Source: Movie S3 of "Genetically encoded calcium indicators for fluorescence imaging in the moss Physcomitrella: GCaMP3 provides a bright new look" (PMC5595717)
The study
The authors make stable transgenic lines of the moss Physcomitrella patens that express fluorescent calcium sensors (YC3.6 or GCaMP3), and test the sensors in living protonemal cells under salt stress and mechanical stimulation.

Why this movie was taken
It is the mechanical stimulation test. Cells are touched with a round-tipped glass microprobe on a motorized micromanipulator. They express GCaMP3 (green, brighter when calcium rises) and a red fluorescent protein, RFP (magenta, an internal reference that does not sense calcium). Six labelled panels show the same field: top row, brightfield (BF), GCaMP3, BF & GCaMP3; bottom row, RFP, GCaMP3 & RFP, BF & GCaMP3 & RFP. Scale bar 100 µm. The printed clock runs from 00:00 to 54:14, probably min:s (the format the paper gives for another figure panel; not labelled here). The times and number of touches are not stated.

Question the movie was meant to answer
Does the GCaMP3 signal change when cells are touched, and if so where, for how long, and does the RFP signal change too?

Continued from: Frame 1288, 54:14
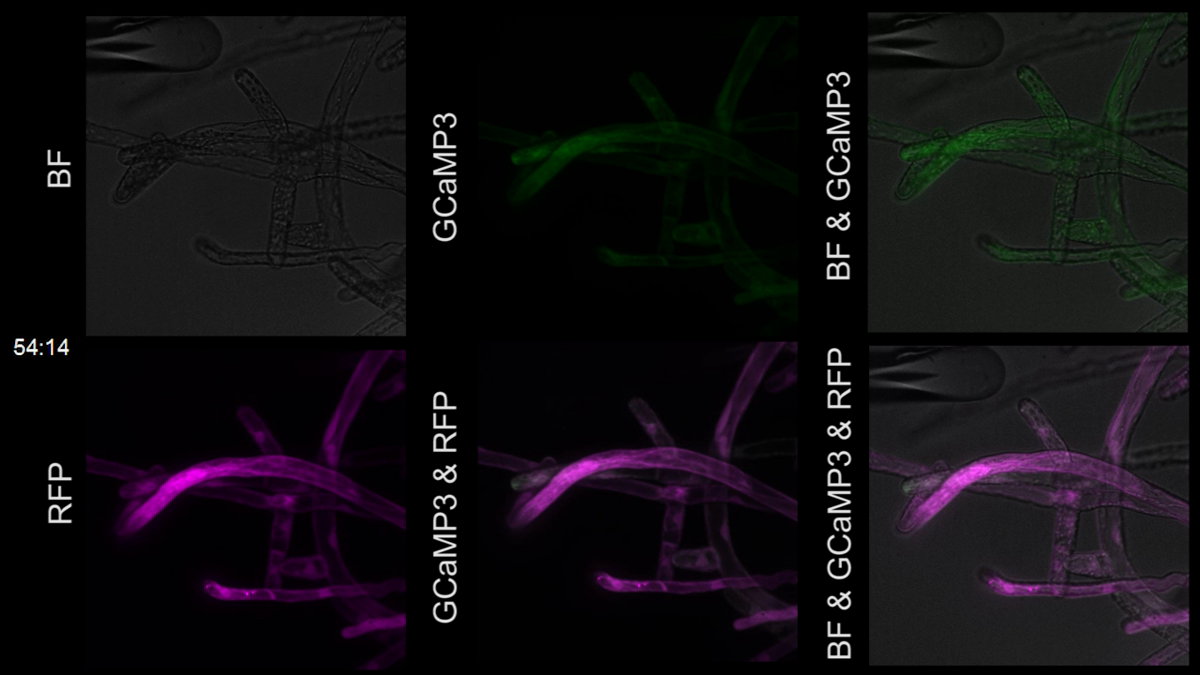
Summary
Moss protonemal cells normally keep cytosolic calcium low with pumps. Touch probably strains the wall and membrane, opening channels until pumps restore rest; the movie shows only the GCaMP3 rise and fall, not the channels, pumps or calcium source. Cells start at rest (00:00). Pressing the arching cell gave a 1.6-fold rise near contact, held from about 03:35 to 04:39 and gone by 05:43. A lower-edge cell rose fivefold at 07:11, and the arching cell flared at 14:36 to 15:28. The upright branch rose after contact at 20:33 and 21:36. The RFP-poor filament beneath the arch flared after release at 24:34, peaking near 25:13 to 25:25. The curved filament and stubby cell flared after sharp bending (26:54 to 27:20), and the downward branch at 30:30, with smaller repeats at 31:59 and 33:28. A cluster of rises from 35:22 to 45:33 included the upright branch (39:11 to 39:37) and the tall filament (36:20, 42:15). Only small local rises followed to 54:14, with shape and RFP largely preserved.

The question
Mostly yes. GCaMP3 rises in touched cells, usually within one cell or stretch of it: near contact at 03:35, in the lower-edge cell at 07:11, in the arching end at 14:36, in the bent filament at 26:54 to 27:20 and in the upright branch at 39:11. Peaks reach about 1.6 to 5 times rest, and each rise usually lasts about one to three minutes. RFP shows no matching rise; it changes mainly with displacement or focus, as at 14:24, when both signals fade. The calcium reading is therefore sound. Attribution to touch is weaker: some pushes gave no flare (24:08, 34:06 in the arching cell), others were followed only after delay, some rises came without contact (15:40, 36:20, 47:27), and probing began within three minutes. In the authors' salt movie, a few cells also rise before salt is added, so untreated activity exists.

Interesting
1. *Rises can start under load, after release, or repeat.* The lower-edge cell brightened while pressed (06:59); others rose as or after the probe left (24:34, 30:30, 38:58). The downward branch then repeated twice, about 90 s apart and weaker each time. Fairly sure of the timing, unsure of the cause. Test: hold loads for varied times, vary release speed and image faster, with channel blockers or low external calcium.

2. *Calcium rises travel slowly, in either direction.* The tall filament's signal moved from base to far part near 36:20 and back from far part to base near 42:15, both at about 1 µm/s; the second began where the probe had pressed. The upright branch's moved from tip to base at about 0.7 µm/s (21:36 to 22:14). Probably regenerative waves. Fairly sure of the movement, less of the trigger. Test: record unprobed plants at second-scale intervals.

3. *A flare can stop at a cell boundary.* The arching flare's edge stayed at a step in RFP (14:50 to 15:28), and the RFP-poor cell's signal ended at one transverse line twice (25:38, 39:11), perhaps because a cross-wall limits spread through plasmodesmata. Fairly sure these are cross-walls, unsure they block calcium. Test: stain walls, image confocally and stimulate single cells by laser.

